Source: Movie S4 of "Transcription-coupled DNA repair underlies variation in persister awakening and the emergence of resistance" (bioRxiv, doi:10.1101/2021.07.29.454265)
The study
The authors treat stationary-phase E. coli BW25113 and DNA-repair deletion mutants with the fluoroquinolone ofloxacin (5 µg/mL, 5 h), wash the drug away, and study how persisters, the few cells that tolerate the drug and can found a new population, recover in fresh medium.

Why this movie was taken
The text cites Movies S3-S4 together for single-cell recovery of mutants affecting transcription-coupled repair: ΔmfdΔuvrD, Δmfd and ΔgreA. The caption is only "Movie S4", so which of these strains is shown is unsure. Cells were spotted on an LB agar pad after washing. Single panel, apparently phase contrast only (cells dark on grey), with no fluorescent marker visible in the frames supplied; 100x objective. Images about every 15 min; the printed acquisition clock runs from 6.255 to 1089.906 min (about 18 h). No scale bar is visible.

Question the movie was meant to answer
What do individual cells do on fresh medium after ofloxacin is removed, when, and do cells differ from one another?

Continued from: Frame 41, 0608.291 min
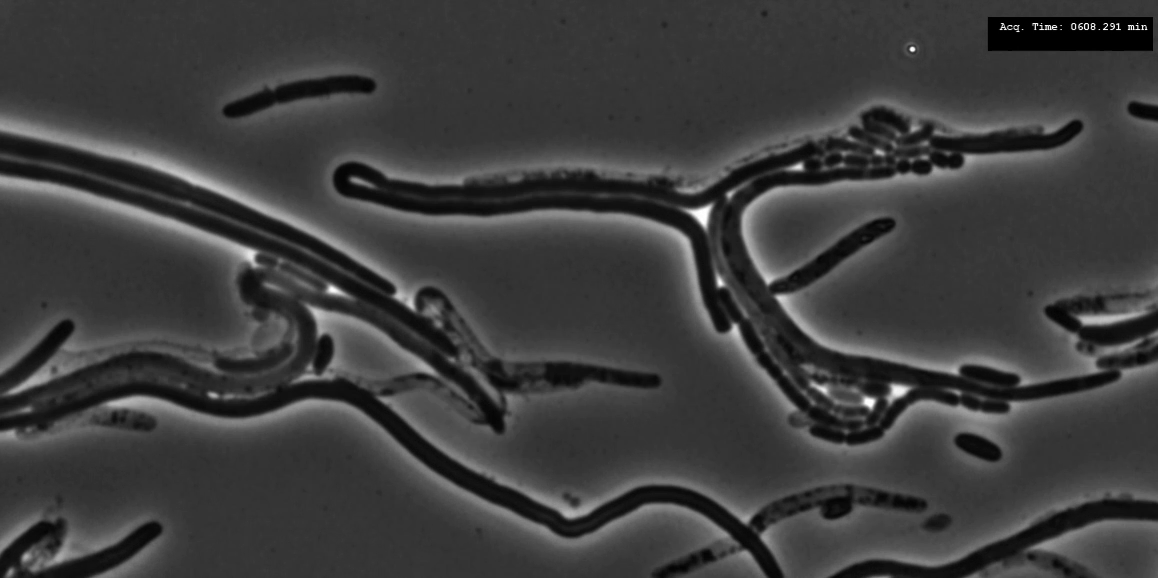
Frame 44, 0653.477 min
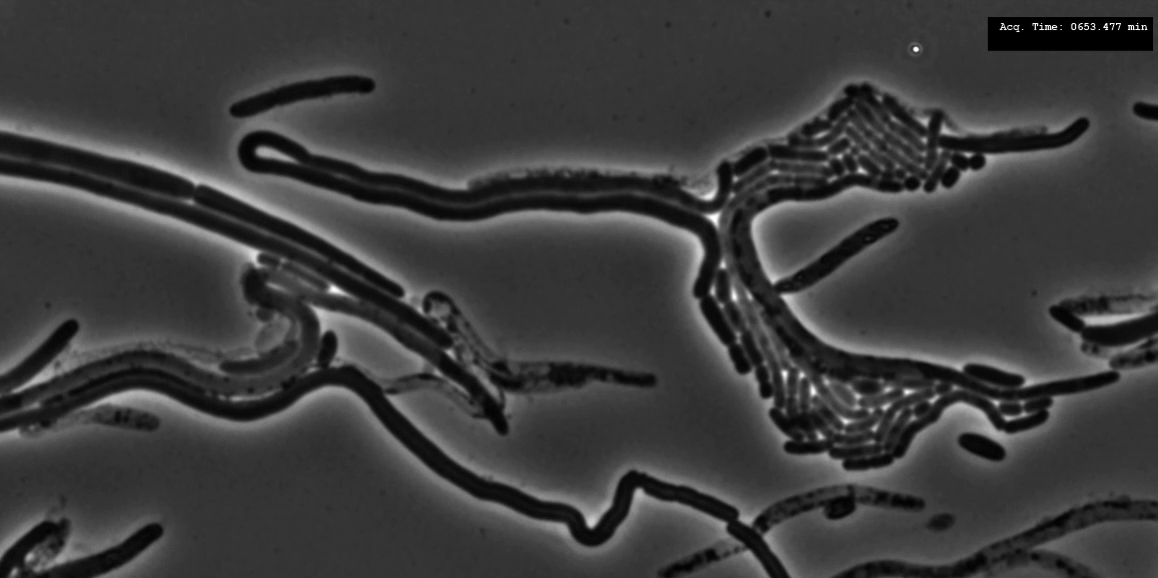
Two reviving lineages on the right are now becoming microcolonies. The short rods made by fragmentation at both ends of the curved filament bundle lengthen, divide and at least double in number in 45 minutes. The packed area expands outward as well, so this is new growth and not only the cutting of stored filament length, which strengthens the earlier hint. Many daughters presumably carry repaired, segregating chromosomes. Their paler look in the packed interior is probably phase shading, not lysis.

Septation also reaches other long cells. The upper left filament is parted by 638 minutes, the lower central filament by 653 as its lengthening body buckles into a kink, and the hairpin filament sheds short cells from its lower end while its loop still advances. FtsZ is thus released at different times in different cells.

Failure persists: the long lower-right filament, dense at 608, turns grey and mottled, and the already mottled filament on the bundle's inner curve grows patchier while a dense segment beyond it survives, probably behind a septum. The early divided pair has not grown and has begun to shorten slightly, which hints at falling turgor.

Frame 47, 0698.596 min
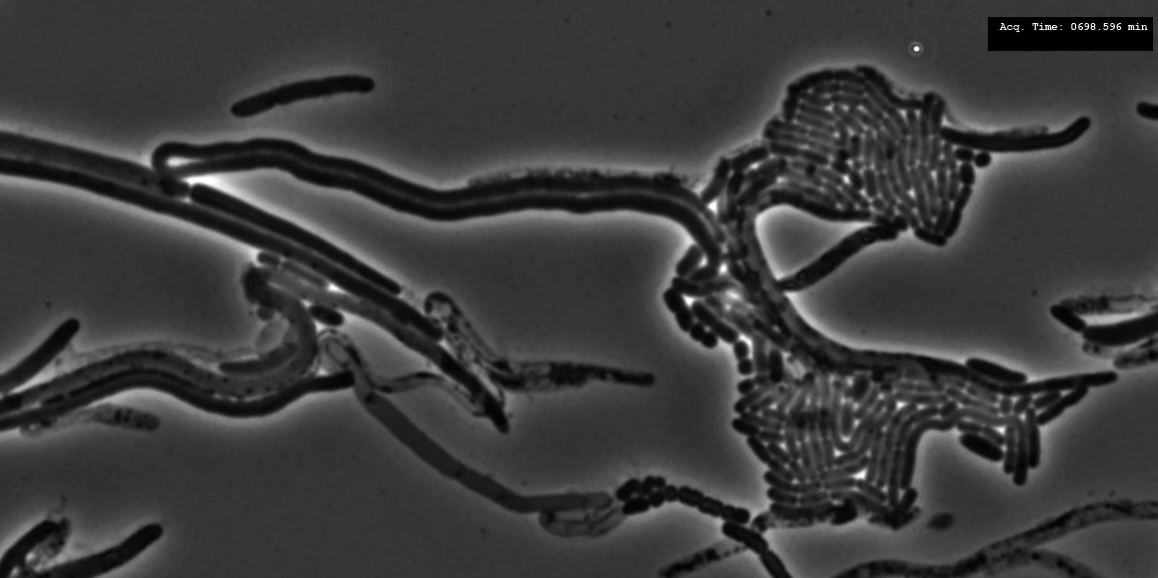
The two right-hand microcolonies roughly double in area again within 45 minutes. Short rods keep growing and dividing, packing into aligned patches that bulge outward, so recovery persists over successive divisions. The hairpin filament also sheds more short cells from its lower end while its loop advances until it meets the upper left filament. It is growing and dividing at once, probably because Z-rings form only in some stretches.

The lower central filament shows how septation can rescue part of a cell. Its far end is cut into a chain of very short, bead-like cells by 668–683 minutes, while the undivided body still lengthens and buckles into loops. By 698 that body is grey and its looped stretches are empty outlines, yet the chain and the portion beyond the opposite end stay dense. Septa probably sealed them off. Emptier loops hint that strained bends failed first, though DNA damage may underlie the collapse. Whether the beads can grow is unknown.

The upper left filament also pales by 698.

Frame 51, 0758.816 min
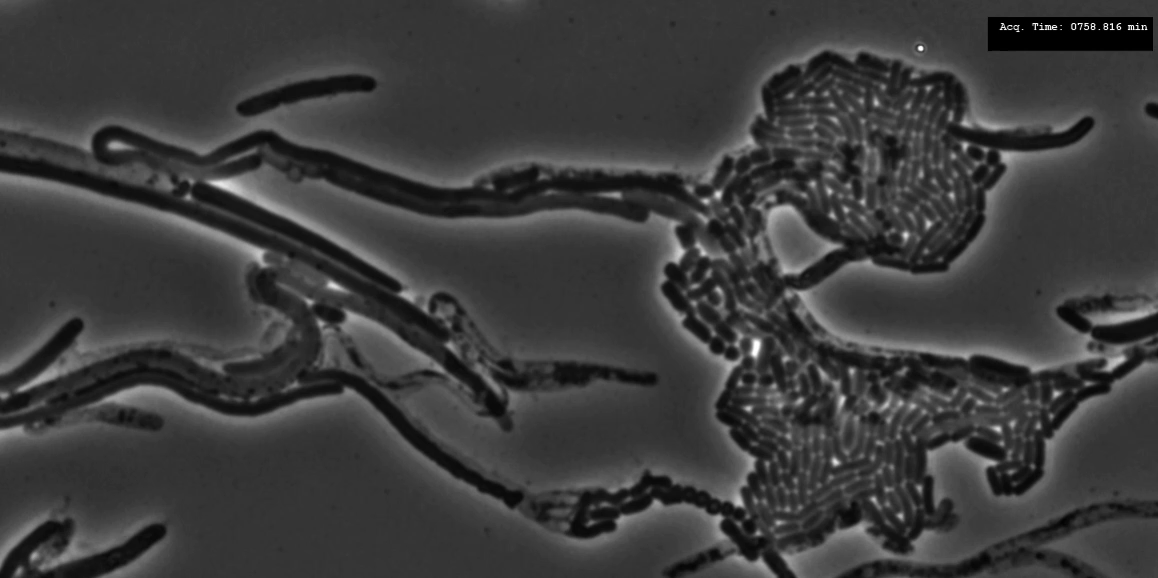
Recovery continues, but the two large right-hand microcolonies now widen more slowly, with most of their outward gain before about 730 minutes. Their packed rods keep dividing and many look shorter, as when septation outpaces elongation. Local nutrient depletion or crowding could slow them, though dark interior patches may be cells stacking in a second layer, which would hide growth. Between the colonies, short cells fill the outer side of the curve while the greying inner filament collapses by 743 minutes.

The bead-like cells answer an open question: several nearest the ghost lengthen into short rods and jostle into doubled rows, so at least some can grow. The dense filament behind that ghost advances along its whole track, displacing or compressing the remains, and by 743–758 has divided, its new ends sliding past each other.

The hairpin's loop advances until its arms split by 743–758, leaving free ends. One strand pales as well, so septation again comes alongside failure. The upper left filament becomes a granular ghost.

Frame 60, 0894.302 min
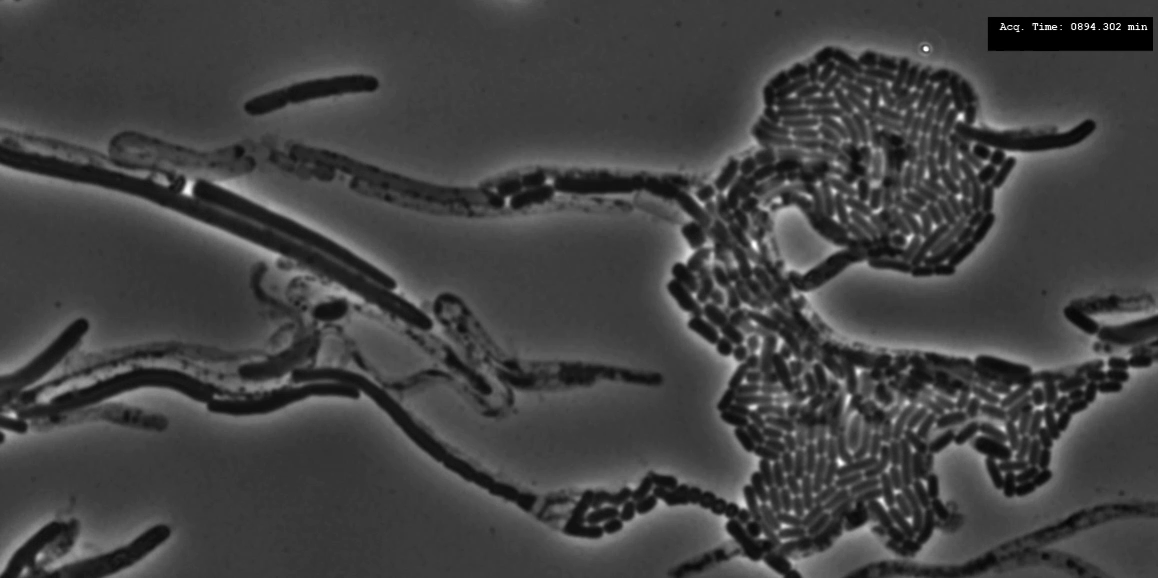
The whole population now appears to be entering a second growth arrest. Both microcolonies keep almost the same outlines for 135 minutes, while their rods become shorter and more sharply separated, notably along the lower colony's right arm. Septation is finishing with little new elongation, the reductive division typical of *E. coli* entering stationary phase. Surviving filaments also nearly stop lengthening; one lower filament completes a division by about 803 minutes, but its ends hardly slide. Arrest both inside and outside the colonies favours shared nutrient or oxygen depletion over crowding or hidden stacking alone.

Stopping growth does not stop death. The thick, grey S-shaped filament empties by 789 minutes, leaving granules and a shrunken cytoplasmic plug; the far end of the central filament is lost too, while its remainder stays dense, probably sealed by a septum. The hairpin loop and adjoining strand fade over about 100 minutes, suggesting slow leakage, yet short dense cells farther along persist. The bead-derived cells also survive, but barely multiply.

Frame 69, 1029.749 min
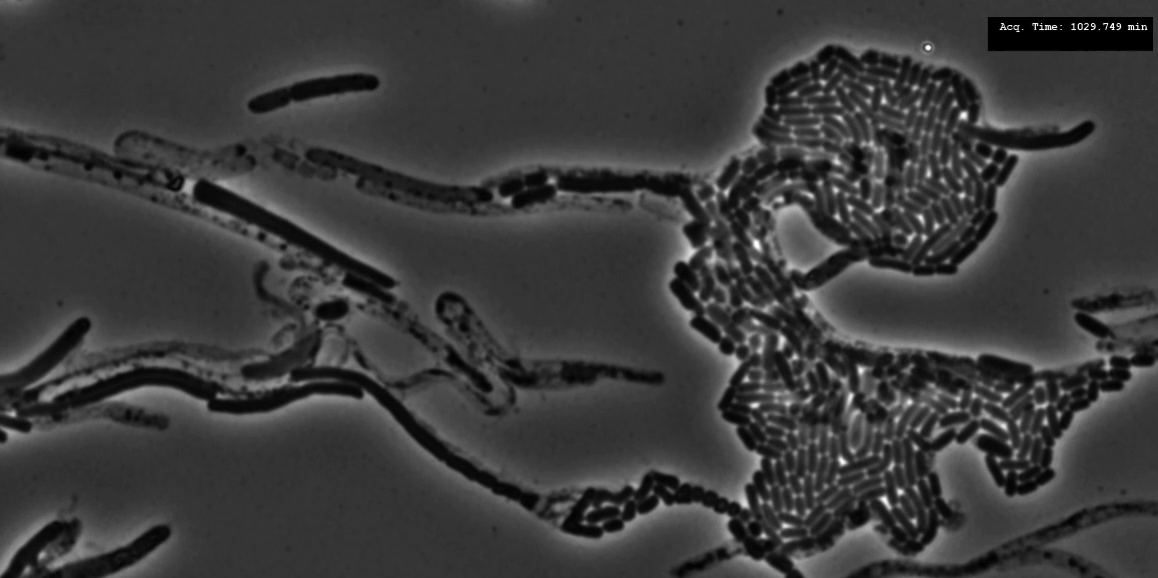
The population stays in its second growth arrest, but a filament that had outlasted most others now fails. The long filament crossing the left side is dense at 909 minutes, faintly mottled by about 939, then grey with dark granules by 969 and a beaded ghost by 1030. Cytoplasm is probably leaking slowly through a failed envelope while the remainder condenses. Dense blocks persist at both visible ends; the one near the tip shortens, so it looks more like retracting cytoplasm than a compartment sealed by a septum. The rod lying against it stays dense and unmoved, so shared starvation alone cannot explain the death. Lasting DNA damage or a weakened wall remains possible.

At the right margin, one arm of a bent pair, already greying at 894 minutes, empties between about 924 and 954. The short dense cell joined to its end survives, so a septum between them probably held.

Both microcolonies keep their outlines and cell arrangement, now for roughly 270 minutes, which strengthens the case for stationary-phase arrest. Their dense rods look intact, though phase contrast cannot prove viability.

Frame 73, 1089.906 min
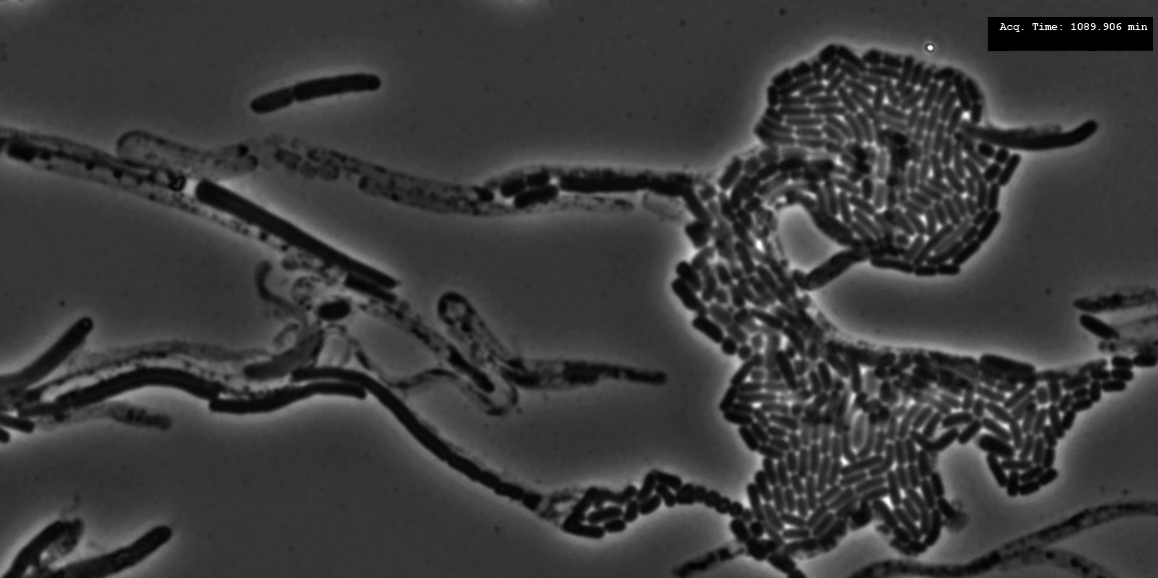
Growth and division stay arrested to the end of the movie, but envelope failure does not stop completely. The strand from the old hairpin, still grey and partly filled at 1029 minutes, loses most of its remaining density between about 1045 and 1060, leaving a granular outline. Its earlier slow fade was therefore incomplete, and the wall or membrane probably gave way further. The short cells and longer segment directly beyond it stay dense, again suggesting that completed septa confine leakage.

The microcolonies now keep their outlines and arrangement for roughly 330 minutes, as expected of stationary phase. The bead-derived cells are dense and static. The early divided pair is also dense, but it has shortened by about a fifth from its longest, mostly after 608 minutes, so it has probably lost turgor and may no longer be viable.

The system thus ends divided by fate: a few filaments fragmented into multiplying lineages, many lysed, and some cells stayed intact without founding colonies. Elongation or a single division did not predict recovery. Failed DNA repair probably contributed, but phase contrast cannot show damage, SOS activity or the viability of the dense survivors.

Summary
After ofloxacin, these *E. coli* cells restarted wall synthesis and cytoplasmic growth before productive division. Short stationary-phase rods lengthened visibly by about 50 minutes and became long filaments by 292. This fits SOS-induced SulA holding FtsZ back while breaks were repaired, although no marker shows it. The first off-centre septum appeared at 277–292 minutes, but those two products never grew and later shortened by about a fifth. From about 427–442 minutes, long filaments septated at several sites while still elongating. On the right, both ends of one hairpin-shaped filament were cut into short rods that lengthened and divided, and by 608–698 minutes they formed two expanding microcolonies. Bead-like cells from the lower central filament also became short rods by about 758.

Envelope failure ran alongside, from 142 minutes almost to the end, taking anywhere from one 15-minute interval to over 100 minutes. Pallor was not always death: one short cell only looked pale between thick neighbours, and one oval's retracted cytoplasm refilled by 397 minutes, although that oval lysed by 487. Colony expansion slowed after about 730 minutes and stopped by 759–894. The rods became shorter, as in reductive division, so probably a second stationary phase began.

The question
The movie answers this partly. On fresh medium, cells differ strongly. Most rods filament (292 minutes). Some filaments then fragment into multiplying lineages (608–698), many lyse before or after septation (487, 698, 1090), and others stay dense without founding colonies. Small ovals lengthen by about half and then nearly stop, and at least one is lost. Filamentation precedes recovery but does not guarantee it. The colony-founding rod had only doubled by 172 minutes, when the fastest had more than quadrupled, so early speed did not mark it. Likewise, wild-type persisters recovering from the same ofloxacin dose filament and septate at several sites, with no consistent growth feature separating them from cells that die [PMC6414640]. Growth over successive divisions is the best evidence of persister recovery. The uncertain strain and lack of a wild-type or untreated control in this movie prevent linking these fates to Mfd, UvrD or GreA. Phase contrast cannot show damage, SOS or viability.

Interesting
First, septa may rescue parts of a filament. At 698 minutes the central filament's body is grey while its bead-like chain stays dense and later grows. I am fairly confident that leakage is confined, less so that timely septation decides survival. Membrane dye, propidium iodide and FtsZ-GFP could test this.

Second, both microcolonies trace mainly to one filament. Its two ends fragmented while its hairpin middle kept elongating, and much of that middle later lysed. Intact chromosomes might have segregated mainly toward the ends; this is a guess. The founder is clear at first fragmentation, but later intermingling hides smaller contributions from neighbours. A labelled nucleoid and an SOS reporter could show whether the ends were repaired first.

Third, filaments still lysed after colony growth had stopped, including the long left-hand one at 939–1030 minutes beside a dense, static rod. Persistent DNA damage, wall weakness or SOS-induced prophage functions might be responsible; this is a guess. Untreated filaments made by SulA expression, prophage-deleted strains and refreshed medium would separate these causes.

